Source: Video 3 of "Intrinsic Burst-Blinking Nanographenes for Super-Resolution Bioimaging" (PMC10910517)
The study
The authors make nanographene dyes (small, defined pieces of graphene) and test them as labels for single-molecule localization microscopy (SMLM). SMLM builds a super-resolved image from many frames, and needs fluorophores that switch between a fluorescent and a dark state so that neighbours can be located separately.

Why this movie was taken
It is one of a series imaging the same kind of sample in air and in solutions from pH 1 to pH 13; this one is at pH 3. There are no cells. The sample is amyloid fibrils of the peptide Aβ1–42, labelled by physisorption with DBOV-OTEG, a red-emitting nanographene carrying hydrophilic side chains. Single greyscale panel; bright signal is taken to be DBOV-OTEG fluorescence. These appear to be raw camera frames, not the reconstructed image. 101 frames, printed clock 0.00 to 5.00 s, so about 0.05 s per frame. Scale bar 2 µm.

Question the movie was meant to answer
In acidic solution, where is the label's fluorescence seen, and how does it behave from frame to frame over the recording?

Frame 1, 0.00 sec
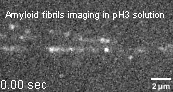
Aβ1–42 peptides have assembled here into amyloid fibrils, in which β-strands lie across the fibril axis and stack along it into long sheets. In other work such fibrils are only around ten nanometres wide, far below the resolution of this raw frame, so the width of the signal reflects optical blur. DBOV-OTEG is held by physisorption, not a covalent bond; its flat aromatic core probably rests against hydrophobic grooves of the fibril while the hydrophilic chains face the water. For SMLM, each dye must spend most of its time dark and emit in brief bursts. pH 3 lies below the peptide's isoelectric point of 5.3 (PMC9828734), so its net charge turns positive, which could loosen or alter dye binding. The parent DBOV core showed no significant pH dependence of emission (PMC8283754), so binding is the likelier weak point.

At the start the dye is still emitting from the fibrils. Fluorescence follows one nearly straight track across the roughly 17 µm field, with a continuous stretch of 3–4 µm where several emitters probably overlap, and gaps where dyes are dark or absent. A second, fainter row of spots beside it suggests another fibril, and a separate faint group lies at the upper left. A few isolated spots could be dye on short fragments or on the glass. One frame cannot show blinking.

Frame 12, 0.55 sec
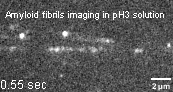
At pH 3, DBOV-OTEG is switching between emitting and dark states while the fibrils stay in place. At the far end of the main fibril's continuous stretch, the bright emitter seen at the start is dark by 0.05 s; a flash within about 0.07 µm of it follows at 0.35 s and is over by 0.40 s. Midway along that stretch, another burst rises at about 0.30 s, stays strong through 0.45 s, and has dropped to its surroundings by 0.55 s. Two strong bursts then appear about 4 µm apart, one on the fainter upper fibril and one in the separate faint group at the upper left.

The two flashes at the far end could be one molecule returning from a reversible dark state, dye unbinding and rebinding, or a neighbour closer than the optical blur. A spot well away from the fibrils recurs in place more exactly, at 0.05–0.10 s and again from 0.40 s, suggesting reversible darkening of dye fixed on glass or a fragment. Dimmer, steadier fluorescence still outlines the main fibril, probably from several overlapping dyes, so acid has not visibly stripped the label over this half second.

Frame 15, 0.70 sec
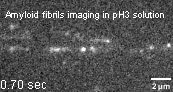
Individual DBOV-OTEG emitters keep leaving and entering the fluorescent state within one to three frames, so at pH 3 the active sites change along fibrils that stay put. The strong burst at the upper left has nearly vanished by 0.60 s, while the one on the upper fibril is dimmer then and faint by 0.65 s. On the main fibril, the midway site that was bright from 0.30 to 0.45 s and dim at 0.55–0.60 s fires again in the same place at 0.65 s and is still on at 0.70 s, as expected if a dye returned from a short dark state. An intermediate brightness may mean that a molecule switched off partway through the exposure.

Toward the far right, bursts and faint fluorescence line up along a slightly tilted path, probably a continuation of the main fibril or a second segment. The emitter at its end stays on in all four frames, so on-times vary, or several dyes overlap there. Off the fibrils, one spot flashes only at 0.65 s, which could be dye briefly touching the glass or a blinking molecule fixed there.

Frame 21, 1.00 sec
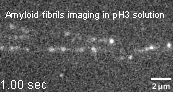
DBOV-OTEG keeps blinking at pH 3, and neighbouring sites now fire at different times, the separation SMLM needs. On the upper fibril, the emitter bright at 0.70 s is off by 0.75 s; at 1.00 s a burst appears roughly 0.4 µm further along, probably from a second dye. On the main fibril, the strong emitter at 0.70 s dims at 0.75 s, recovers by 0.80 s and is weak again at 1.00 s, another sign of reversible darkening or of overlapping dyes taking turns. The bright stretch beside it thins to separate spots from 0.80 s as some dyes go dark.

Within the faint fluorescence at the upper left, two bursts start at 0.75 s and end by 0.85 s. The stronger fires within about 0.02 µm of the burst seen there at 0.55 s, after three dark frames, so one unusually bright dye or tight group has probably switched back on. Fluorescence increasingly fills in the tilted far-right path, strengthening its reading as a fibril. Just below its near end, an emitter that was on at 0.00–0.05 s returns in place at 0.85 s and persists to 1.00 s, while another spot off the fibrils flashes only at 0.90 s.

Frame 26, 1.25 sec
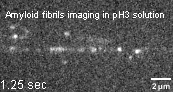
DBOV-OTEG keeps cycling at pH 3, and the new bursts reveal more of the fibril. At 1.25 s a dye fires in the gap between the main fibril and the tilted far-right path, on the main fibril's line, while another near the path's start strengthens from faint fluorescence at 1.20 s. This supports one bent fibril, or two touching end to end, that looked broken because dyes there were dark or sparse.

The long-lasting emitter at the far end goes dark by 1.15 s and one further in by 1.25 s; whether they have bleached is not yet clear. Below the path, the emitter that lit at 0.85 s is dark at 1.20 s but returns weakly in place at 1.25 s. A second site about 1.1 µm away bursts at 1.05–1.10 s, so this may be a short separate fibril. At the upper left a dye lights at 1.15 s and strengthens through 1.25 s.

The main fibril's continuous stretch refills from 1.15 s, so much of its earlier thinning was reversible, through recovery from dark states or dye rebinding.

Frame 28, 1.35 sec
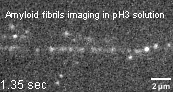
DBOV-OTEG emission shifts outward along the tilted fibril as different dyes take turns. The gap dye that fired at 1.25 s is almost dark by 1.30 s, and the emitter at the path's start fades by 1.35 s. Meanwhile a site about 1 µm further along jumps from faint to the brightest in the field at 1.35 s, and two sites beyond it, faint at 1.30 s, strengthen. Emission returning to the outer path shows that dyes able to fluoresce remain there, so the earlier darkness was not wholesale bleaching or label loss.

On the main fibril, a site that has been bright almost continuously since about 0.5 s flares at 1.30 s and then drops to dim fluorescence. The flare may be a second dye adding its light for one frame as the long-lived emitter switches off. The emitter below the path stays on throughout, confirming its return at 1.25 s.

Well away from the fibrils, two sites about 0.8 µm apart light up at 1.35 s. One is the spot that recurred during the first second, so it is probably blinking dye fixed on glass or on a small fragment.

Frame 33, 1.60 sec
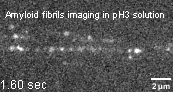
DBOV-OTEG emission moves back inward along the tilted fibril as one long burst gives way to another. The dye that lit at 1.35 s stays bright through 1.50 s, weakens at 1.55 s and is off by 1.60 s, while fluorescence about 1 µm nearer the main fibril rises from faint at 1.50 s to the brightest in the field at 1.60 s. Both sites emit separately at 1.55 s, so these are different dyes taking turns rather than one sliding along the fibril. Below the path, the emitter nearly vanishes at 1.50 s and recovers in place by 1.55 s, another reversible dimming.

Near the main fibril's left end, an elongated burst at 1.60 s probably comes from two dyes too close to separate in one frame, the overlap SMLM must avoid. The off-fibril pair holds position for several frames before both go dark by 1.60 s, which favours attached dye over fleeting contact with the glass.

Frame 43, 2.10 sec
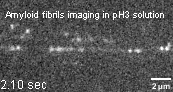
DBOV-OTEG keeps most of the fibril sites cycling at pH 3, but the balance along the main fibril shifts. The near half of its continuous stretch merges into steady fluorescence from about 1.85 s, probably several dyes emitting at once, while the far half, active at 1.70–1.95 s, is largely dark by 2.00 s. Earlier refilling of this stretch suggests dark-state residence, but bleaching or unbinding is possible.

On the tilted fibril, the emitter nearest the main fibril is dark at 1.70–1.85 s and back in place by 1.90 s. The far end emits through most of the interval, peaking at 1.85 s from a site about 0.4 µm from the one lost at 1.15 s; at 2.10 s this site and another 0.6 µm inward fire together, so usable label remains there.

Below the tilted path, the persistent emitter is off from 1.80 s, when a site 0.8 µm away fires exactly where a flash was seen at 0.65 s. Below the main fibril, a dye bursts at 1.70–1.75 s in the same place as the flash at 0.90 s, and another about 0.8 µm away emits at 1.95–2.00 s, so these are fixed, recurring sites. They and the spots below the tilted path fall along one gently tilted line roughly 1 µm below the main fibril, which suggests a sparsely labelled fibril at least as much as dye on glass.

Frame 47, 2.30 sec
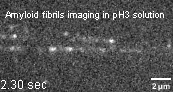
DBOV-OTEG activity thins along the main fibril at pH 3, so a merged stretch becomes separable. Its near half is continuous until 2.20 s, but from 2.25 s two strong sites about 1.7 µm apart dominate as the dyes between them dim. In the gap toward the fibril's left end, a dye glows faintly at 2.20 s, peaks at 2.25 s and fades by 2.30 s, close to where weak emission had appeared between 1.35 and 1.95 s. Its place near the fibril's line suggests that the fibril runs through this gap, with few or mostly dark dyes.

On the tilted fibril, the strong far-end burst lasts about one frame, leaving a weaker emitter nearby. The strong site nearer the main fibril emits through 2.25 s and is faint by 2.30 s. Then a bright burst appears on the upper fibril, within about 0.02 µm of the one at 1.00 s, so that dye has probably returned after a long darkness.

At the upper left, one emitter fades after 2.15 s and another, 1.3 µm away, rises from 2.25 s within 0.1 µm of the emitter that was on from 1.15 to 1.85 s. With no bright spot travelling between them, two fixed sites are likelier than one moving dye.

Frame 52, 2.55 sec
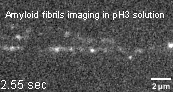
DBOV-OTEG molecules at pH 3 are still returning from darkness halfway through the recording, so the fibrils keep a pool of usable label. On the farther part of the main fibril, one site bursts at 2.35 s, is dark or indistinguishable from its faint surroundings for three frames, then fires within about 0.04 µm at 2.55 s, as expected for a reversible dark state, although rebinding or a close neighbour could mimic it. Also at 2.35 s a dye flashes about 0.5 µm into the sparse gap toward the fibril's left end. On the upper fibril, the 2.30 s burst ends within a frame, while a site about 2.5 µm away emits from 2.40 to 2.50 s, in the place of a flash at 1.15 s.

Below the tilted path, an emitter lights at 2.40 s and holds position through 2.55 s. It coincides with the one dark since 1.80 s, so that loss was likely not bleaching. The tilted fibril's far end, dim until 2.50 s, bursts strongly at 2.55 s.

At the upper left, two dyes about 0.4 µm apart emit together at 2.45 s, and a third site dominates only at 2.50 s, again favouring separate fixed emitters.

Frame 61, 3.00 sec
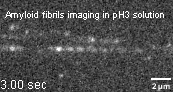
DBOV-OTEG on the main fibril passes through a quiet spell at pH 3 and then recovers, so dim frames do not mean lost label. Its two dominant bursts at 2.55 s weaken by 2.60 s, leaving mostly low, patchy fluorescence through 2.90 s. At 3.00 s a strong burst appears about 0.2 µm from one of those sites, probably from a neighbouring dye. Faint emission now runs almost unbroken toward the tilted fibril, supporting a continuous or touching structure.

A flash at 2.85 s falls on the upper fibril's line about 1.5 µm beyond its usual end. Dye within 0.1 µm of that place also emitted at 0.15–0.25 s, so the fibril probably extends further, with few or mostly dark dyes.

Below the tilted path, the known emitter persists to 2.90 s, while a site 1.9 µm away appears by 2.80 s and peaks at 2.90 s; their simultaneous emission rules out one moving dye, and both sit on the sparse line of spots below the main fibril. Far below the main fibril, the isolated spot known from the first second is lit at 2.70 s, dark at 2.80–2.85 s and back in place by 2.90 s, probably blinking label fixed to glass.

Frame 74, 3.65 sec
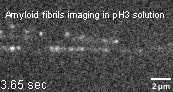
DBOV-OTEG emission on the upper fibril is being passed among fixed sites at pH 3, and together they trace more of its length. The dye bright at 3.00 s emits through 3.10 s and is off by 3.20 s; another about 1 µm nearer the upper-left end is strong at 3.45–3.55 s and fades by 3.65 s, when a third, near the opposite end, brightens. A site between this group and the upper-left end stays on in every frame. One about 2.6 µm beyond it emits at 3.10–3.35 s, is dark at 3.40 s and returns in place from 3.45 s, a brief dark state. Their rough alignment suggests that the fibril extends further that way.

On the main fibril, the strongest burst in the field rises at 3.20 s, peaks at 3.25 s in the continuous stretch and is gone by 3.30 s. Two sites about 0.7 µm apart at the left end trade dominance, the inner one dimming at 3.40–3.55 s and recovering by 3.65 s. A burst at 3.55 s lies about 0.2 µm off the fibril's axis, possibly dye on an adjoining fibril or on glass.

The tilted fibril brightens at two sites at 3.20 s, one of them peaking at 3.25 s, but is weak by 3.65 s. Off-fibril spots below the main fibril are dark then too; earlier recoveries make bleaching an uncertain explanation.

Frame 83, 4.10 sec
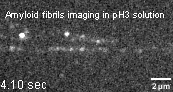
DBOV-OTEG now fires inside the sparse gap of the main fibril at pH 3, supporting the earlier reading that the fibril runs through it. A dye there lights briefly at 3.70 s, within about 0.05 µm of the flash at 2.35 s; another site about 0.3 µm away glows at 3.95 s, is the brightest in the field at 4.00 s and is off again by 4.05 s. The offset suggests two neighbouring dyes.

On the upper fibril, the outlying emitter from 3.65 s lasts through 3.85 s and is dark by 3.90 s, while the long-lived one 2.6 µm away never visibly switches off and strengthens at 4.10 s. Such different on-times may reflect different binding environments, or several dyes sharing that site.

An exceptionally bright burst, absent at 4.00 s, is under way in the upper-left patch by 4.05 s and continues at 4.10 s. It sits within about 0.05 µm of the equally strong bursts at 0.55 and 0.75 s, so one unusually bright dye, or a tight group, has probably come back after more than three seconds largely dark. The tilted fibril stays mostly faint.

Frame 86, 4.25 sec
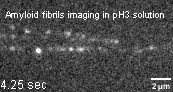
DBOV-OTEG emission at pH 3 moves to the upper fibril's far end as fixed dyes take turns. Two sites about 0.7 µm apart emit together at 4.15 s, then a site roughly 1.1 µm further out takes over at 4.20 s and stays on; it coincides with the dye that brightened at 3.65 s, so that label was dark, not lost. The fibril's long-lived emitter dims from 4.15 s and is only a diffuse glow at 4.20 s, so its steadiness has limits. At 4.25 s a dye lights about 1.9 µm beyond it toward the upper-left patch, supporting the fibril's extension that way.

In that patch the exceptional burst weakens at 4.15 s and is gone by 4.20 s, while a neighbour 0.7 µm away persists. In the main fibril's gap, the brightest emitter in the field switches on at 4.25 s within about 0.05 µm of the faint one seen at 2.25 s. The three sites that have fired in this gap step progressively off the fibril's axis, by up to about 0.2 µm, so a local bend or an adjoining fibril is possible.

The tilted fibril also revives, with the site that was bright at 0.65–1.20 s strongest again at 4.20 s, so its dimness was not complete label loss.

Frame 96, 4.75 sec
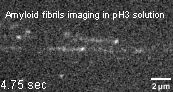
DBOV-OTEG label on the main fibril passes from several strong bursts to mostly low fluorescence at pH 3, with on-times that differ widely between sites. The gap emitter that lit at 4.25 s stays on to 4.70 s, with dips at 4.45 and 4.60 s from which it recovers, and is dark at 4.75 s. This may be one dye's unusually long on-state interrupted by brief dark periods, or several dyes overlapping. In the continuous stretch, two sites about 0.7 µm apart emit together at 4.40 s but have faded by 4.60 s, leaving one strong site farther along. Toward the left end, a site that had emitted almost without pause since the start fades at 4.30–4.35 s and recovers clearly only at 4.70 s, so bleaching or loss of some dyes there is possible.

On the upper fibril, the far-end emitter persists throughout, while a dye about 1 µm inward bursts only at 4.60 s.

Below the tilted path, two spots 1.9 µm apart are on together at 4.60 s. They are not the pair seen around 2.9 s but two other positions, and all four lie close to one line, which favours a sparsely labelled fibril. In the upper-left patch, a site lit at 4.35 s returns in place at 4.70 s, so reversible switching or rebinding continues near the recording's end.

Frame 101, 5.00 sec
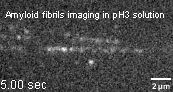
DBOV-OTEG is still switching on the same fibrils as the recording ends, so five seconds at pH 3 have neither stripped the label nor exhausted it. On the main fibril, the strong emitter of 4.75 s drops into the dim background by 4.80 s, and a site about 1.9 µm away takes over. It is strong at 4.85 s, weaker at 4.90 s and brightest at 4.95 s, probably one dye fluctuating or several overlapping. By 5.00 s a dye 1.4 µm to its left also fires, with fluorescence joining the two.

The tilted fibril bursts strongly only at 4.85 s, near its start beside the main fibril, while its outer part stays faint. The upper fibril's far-end emitter weakens without clearly switching off. Below the main fibril, the isolated spot far from the fibrils fades out by 4.90 s. At 5.00 s the site that flashed at 0.90 and 1.70 s fires again within about 0.03 µm, so its dye survived more than three seconds largely dark.

Overall, emission stays concentrated along fixed fibrils and recurs at many sites, which suits SMLM. Reversible dark states probably explain much of this, but the movie cannot exclude dye exchange, and a modest fall in fluorescence along the main fibril suggests some bleaching or loss.

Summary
Aβ1–42 peptides form fibrils whose surfaces hold DBOV-OTEG without a covalent bond, probably through its flat aromatic core. At pH 3 the dye marks a nearly straight main fibril, a fainter upper fibril, a short row at the upper left and a tilted segment that probably continues the main one. The fibrils stay in place for 5 s (drift under 0.02 µm) while the emitting sites change. Most bursts last one to three frames (0.05–0.15 s), and some sites emit for much longer. Sites go dark and fire again within about 0.03 µm, as at 0.55 and 0.75 s at the upper left, and at 0.90, 1.70 and 5.00 s below the main fibril. Dyes in sparse stretches fire at 1.25, 4.00 and 4.25 s, revealing more of the fibrils' course. The main fibril's continuous stretch thins from 0.80 s, refills from 1.15 s, quietens from 2.60 to 2.90 s and is bright again at 5.00 s. These recoveries argue against wholesale label loss, although the main fibril's fluorescence above background falls by about a tenth and fewer bright spots are found per frame late (about 8, against 11 early), so some bleaching or loss is likely.

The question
The movie answers the question clearly for location and visible blinking, and partly for mechanism. At pH 3 fluorescence lies mainly along fixed fibrils, with a few spots elsewhere on glass, fragments or a sparsely labelled fibril. Frames at 0.00, 1.25, 2.30, 3.65 and 5.00 s show the same tracks with different bright sites. Consecutive frames, such as 0.55–0.65 s and 4.15–4.25 s, show emitters switching individually. Sites often fire separately, as SMLM needs, but emitters overlap in dense stretches, as at 1.85–2.20 s. Reversible dark states probably explain much of the switching. A nitrogen-doped relative of the dye blinks for about 0.1 s with only about a thousandth of its time on (PMC8283754); if DBOV-OTEG behaves alike, repeats within seconds may often come from several dyes sharing a site, and dye exchange also remains possible. The companion movies in air and at pH 1, 5 and 7 also show brief bursts confined to fibrils, and the parent DBOV's emission was not pH dependent in other work (PMC8283754). Each is a single, different field, so the size of any acid effect cannot be judged, and raw frames cannot show the resolution gained.

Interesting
First, a stretch of nearly 3 µm in the main fibril rarely fluoresces strongly, and the three sites that fire brightly in it step up to about 0.2 µm off the axis. The fibril may bend there, bind little dye because its surface differs, or be two fibrils lying in line. The scarcity is clear but its cause is not. Atomic force microscopy of the same field, with a second amyloid stain, would separate these.

Second, one site on the upper fibril is detectable in nearly nine frames in ten, dimming around 4.20 s, while neighbours flash briefly. Several dyes may cluster there, or one may sit where its dark state is rarely entered. I favour a cluster, because a single dye of this family is expected to be mostly dark. Photon antibunching or stepwise bleaching would count the emitters.

Third, twelve of the thirteen emitting positions found between the main fibril and the isolated spot far below it, that spot included, lie within 0.2 µm of one line about 8.5 µm long, roughly 1 µm below the main fibril; the isolated spot is the exception. Randomly placed dye on glass would rarely line up so well, so a sparsely labelled fibril is probable, with moderate confidence, although some positions rest on a single weak flash. A longer recording should fill in the line, and a peptide-free control would show how often dye binds glass.

